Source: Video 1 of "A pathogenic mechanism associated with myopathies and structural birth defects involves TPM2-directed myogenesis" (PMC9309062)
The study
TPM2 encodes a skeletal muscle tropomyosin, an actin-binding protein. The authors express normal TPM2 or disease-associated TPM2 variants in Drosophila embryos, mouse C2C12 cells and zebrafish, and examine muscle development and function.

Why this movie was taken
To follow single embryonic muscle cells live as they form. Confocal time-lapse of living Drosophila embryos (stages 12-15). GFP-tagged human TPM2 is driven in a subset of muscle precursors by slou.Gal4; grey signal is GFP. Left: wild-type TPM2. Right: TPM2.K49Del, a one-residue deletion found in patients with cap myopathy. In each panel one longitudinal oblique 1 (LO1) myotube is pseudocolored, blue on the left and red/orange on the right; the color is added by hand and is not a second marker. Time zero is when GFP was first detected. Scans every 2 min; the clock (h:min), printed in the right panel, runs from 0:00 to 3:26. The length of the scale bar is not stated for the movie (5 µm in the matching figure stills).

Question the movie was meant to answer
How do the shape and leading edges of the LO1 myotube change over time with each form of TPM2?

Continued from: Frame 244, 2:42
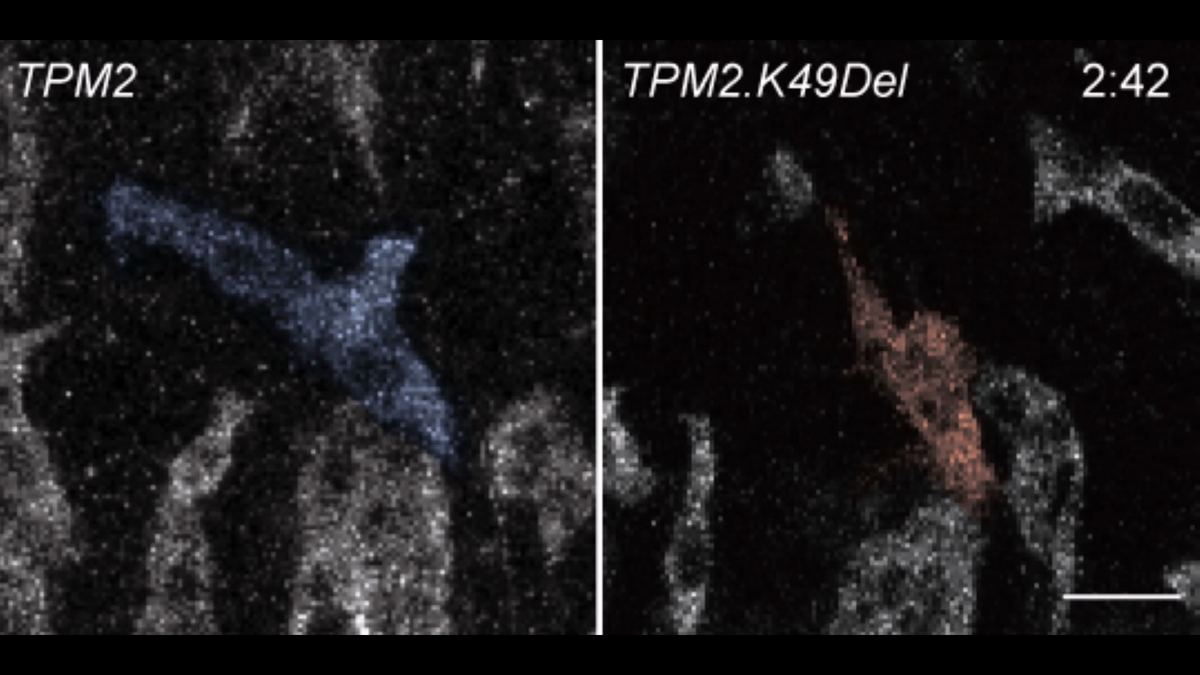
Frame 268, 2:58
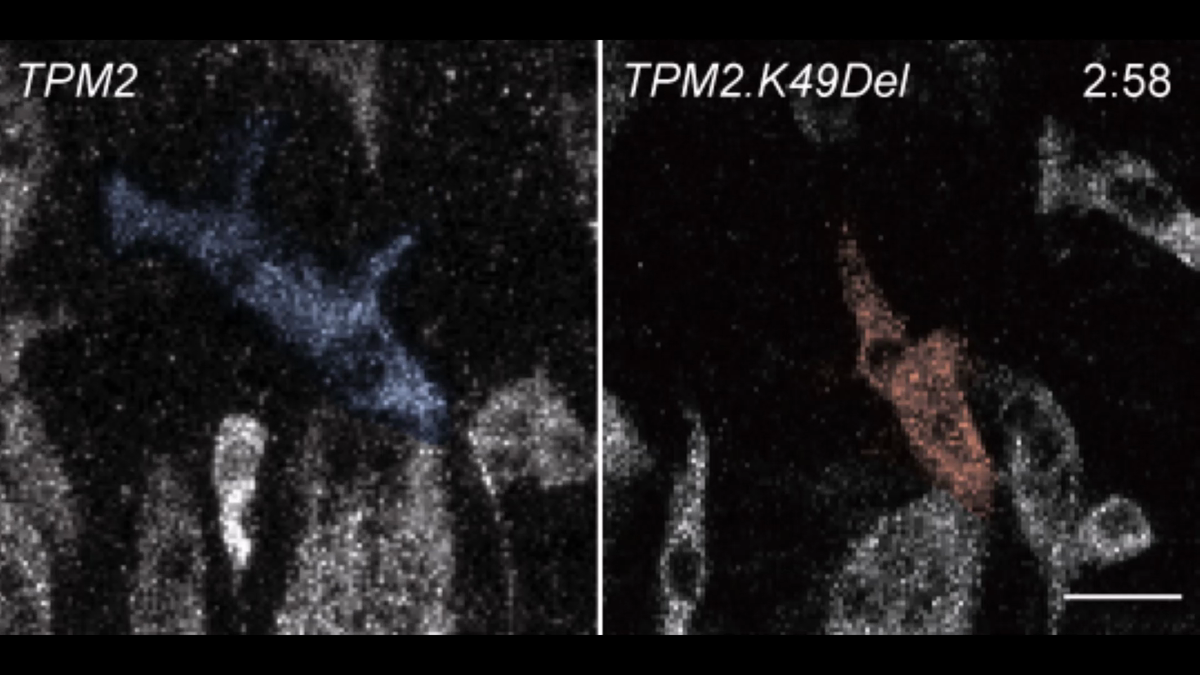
The wild-type TPM2 myotube keeps its main axis while exploring from its side. Its long arm holds its reach and flares at the tip by 2:58. A faint new process rises from the arm's flank; absent at 2:54 and present at 2:56, it grew quickly or entered focus. The old shoulder thins from a stub into a narrow spur, probably as cytoplasm drains back into the body. Local actin assembly can thus produce side protrusions without displacing the established ends.

The K49Del myotube retains the process gained by 2:42, so that extension was not merely transient, but it gains no further length. Its far tip fades around 2:52–2:54 yet remains traceable at 2:58, while the other prong stays a blunt lobe. The small labelled cell beyond the tip shifts away and fades, giving no support for fusion. A GFP-poor oval at the process's base, already distinct at 2:44–2:48, is still there at 2:58, and another is visible in the body in several scans. Both could be nuclei; the first might instead be the cleft closing over.

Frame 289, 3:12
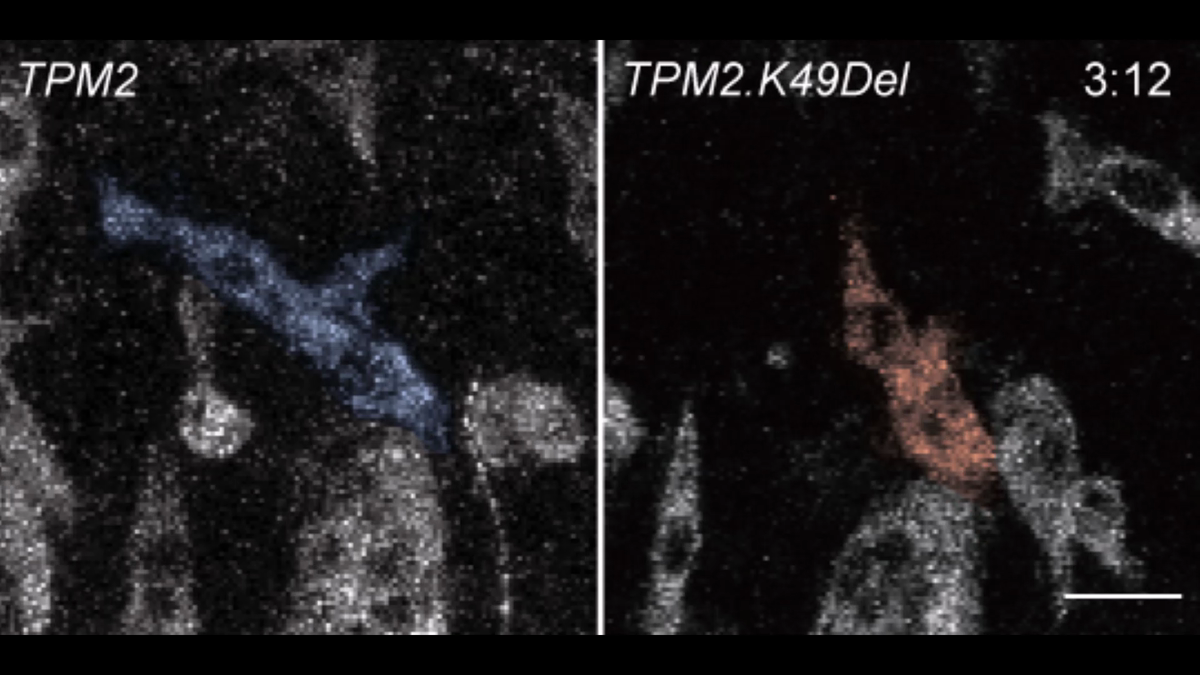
The wild-type TPM2 myotube prunes its newest protrusion while keeping its main axis. The flank process seen at 2:58 fades by 3:02 and is only a bump by 3:04, so it was probably a brief probe that retracted, though loss of focus is possible. Both ends hold their reach. The old shoulder spur widens at its base from about 3:06, probably as cytoplasm flows back into it. A GFP-poor oval is clear in the arm by 3:12 and another lies near the opposite end, consistent with at least two nuclei but not proof of fusion; this plane shows fewer ovals than at 2:14–2:18. A small, bright neighbouring cell withdraws its tail and rounds up, and a thin process lies between it and LO1's arm; contact is not resolved.

The K49Del myotube keeps its long process without clear net extension. The oval at its base persists and enlarges by 3:12, favouring a nucleus over a closing cleft. The second prong stays blunt, while the opposite end broadens against neighbouring muscle cells instead of tapering, leaving the cell compact and irregular.

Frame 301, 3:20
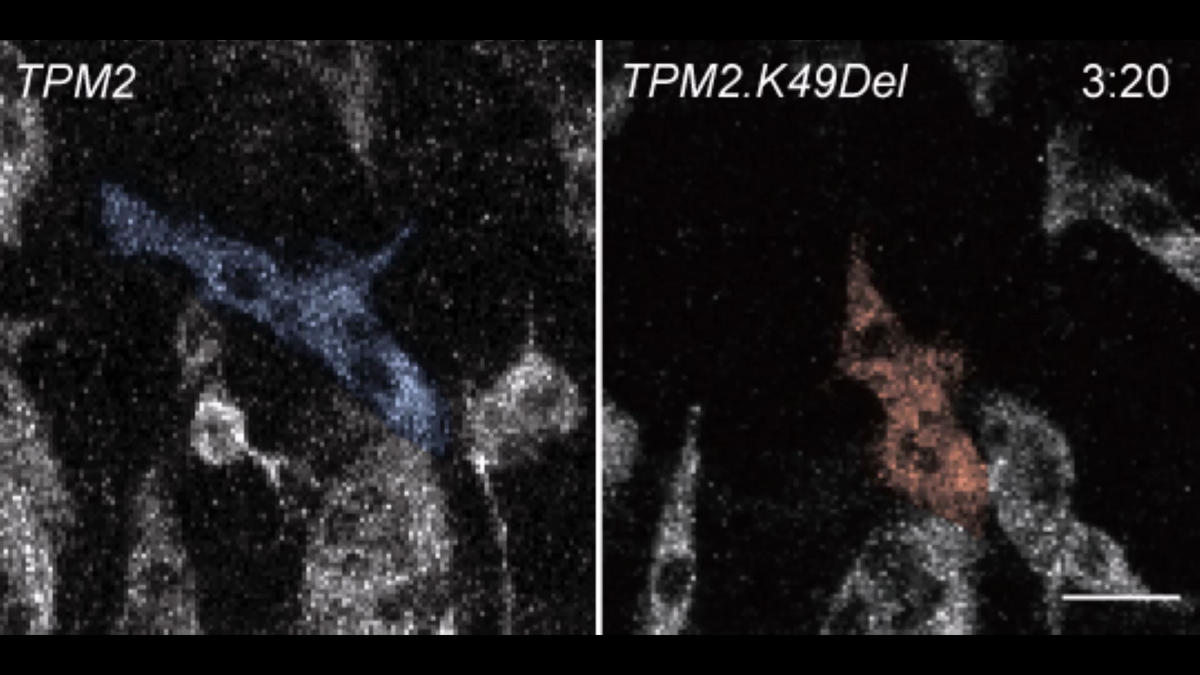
The wild-type TPM2 myotube keeps its two main ends in place while reshaping its side spur. The spur's outer part thins to a fine thread by 3:20 but keeps its reach, and its base broadens into the body, probably because cytoplasm drains back and leaves a slender core. The GFP-poor ovals in the arm and near the opposite end both become clearer, strengthening the case for at least two nuclei. What had looked like the small bright neighbour's process toward LO1 now surrounds its own GFP-poor oval, so it is probably a separate cell or a piece left behind. The bright neighbour sends out a branched process on its far side between 3:18 and 3:20.

The K49Del myotube gains no length. Its long process thins and perhaps shortens slightly at the tip, although the surrounding cells also shift, so true retraction is uncertain. The second prong remains a blunt shoulder. The GFP-poor oval in the body, seen intermittently before, is now distinct alongside the one at the process's base, so this cell may also have two nuclei; poor elongation therefore need not mean that fusion failed completely.

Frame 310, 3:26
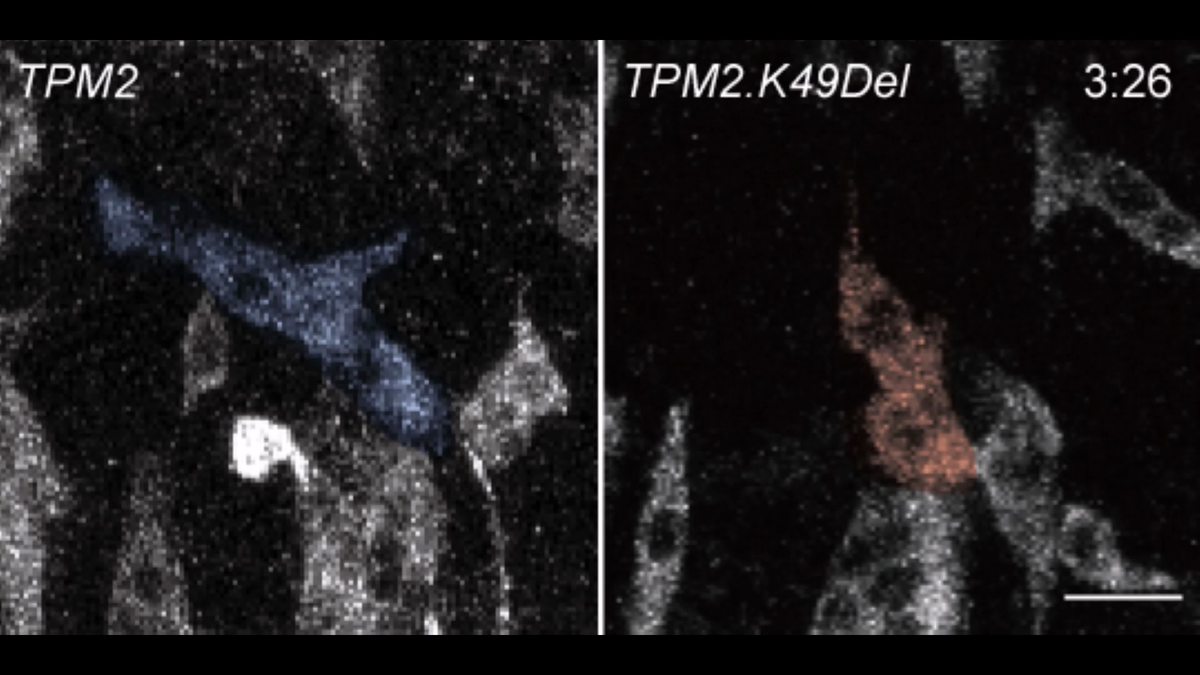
The wild-type TPM2 myotube ends with its two main ends still in place and its side branch reinforced. The spur that was a fine thread at 3:20 thickens into a tapered branch by 3:26, probably as cytoplasm refills an actin-supported core, so the earlier thinning was not the start of withdrawal.

The small bright neighbour pours its body into its new process by 3:24, then condenses beside the large muscle cell by 3:26. The faint cell with its own GFP-poor oval stays behind beside LO1's arm, now clearly apart from it.

The K49Del myotube smooths away most of its second prong, leaving two clear ovals, probably nuclei, along a waisted body. A fine thread reappears at its leading tip by 3:26, so that edge still probes, but the body does not lengthen. In this pair, K49Del permits protrusion but yields a shorter myotube with less stable edges; one cell each cannot establish the mechanism.

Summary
LO1 begins as a founder cell whose actin-rich ends search for tendon cells; in earlier imaging it reached its attachment sites before fusion made it multinucleate (PMC11417883). Tropomyosin coats actin filaments and controls which partners bind them.

The wild-type TPM2 myotube began as a short spindle (0:00), lengthened from both ends by 0:26, briefly probed from one tip (0:28–0:50), and sent a fine process from one shoulder by 1:02–1:12. That process lengthened by 1:42 and filled into a broad arm by 2:08, probably by cytoplasmic flow. Afterwards both main ends largely held position to 3:26, at about twice the starting length, while a flank probe came and went (2:56–3:04) and the old shoulder stayed as a side branch.

The K49Del myotube became measurable only by 0:26. It elongated by about a third around 1:00, then drew back and rounded up (1:12, 1:30), changed direction (1:38), put out a flank process on and off (about 1:52–2:40) and forked (2:04–2:08). One prong extended by 2:42 and persisted, while the other was largely absorbed by 3:26. Its body stayed compact.

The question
The movie answers partly. Wild-type TPM2 LO1 turns an exploratory edge into a stable arm and keeps a long, two-ended shape (1:12, 2:08, 2:58, 3:26). K49Del LO1 starts to elongate and still makes protrusions, but it retracts, and its edges repeatedly round up, split and change direction. It achieves one late, thin extension and ends at roughly two-thirds to three-quarters of the wild-type length, if both panels share one magnification; only one carries a scale bar. Wild-type edges also branch and retract, so the difference lies in how well a main axis is maintained. A second recording from the same study shows the same contrast: the wild-type LO1 becomes a long oblique beam, while the K49Del cell shortens into a many-cornered body. One cell per form here, hand-coloured outlines, delayed detection of K49Del and possible focus shifts limit the conclusion. Tendon attachment and actin are not labelled, so neither targeting nor mechanism is shown.

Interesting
1. The wild-type myotube turns its long axis by roughly 30–35° (1:12 to 2:08), and the original end remains as a side branch. The turn recurs in the second wild-type recording and fits LO1's known choice point (PMC11417883). K49Del instead retracts and later forks, so it may fail to commit to one edge at that choice. I am fairly sure of the turn, unsure of the K49Del reading. Labelled tendon cells, or their ablation, would test this.

2. Fine processes precede thick arms in both cells (wild-type 1:42–2:08; K49Del 2:30–2:42). An actin core may pioneer the route before cytoplasm fills it, with K49Del weakening the core's stability. Confidence is moderate for the sequence, low for the mechanism. Live actin and cytoplasmic markers in volumetric stacks, with acute actin inhibition, could separate the steps.

3. Both myotubes contain more than one GFP-poor oval: up to four in the wild-type cell (2:14–2:18) and two in K49Del (from 2:14, clear by 3:20). If these are nuclei from fusion, poor elongation can occur without complete fusion failure. Confidence is moderate that they are nuclei, low that fusion supplied them or that one plane shows them all. Nuclear and membrane markers, with nuclear counts across many LO1 cells, would test this.

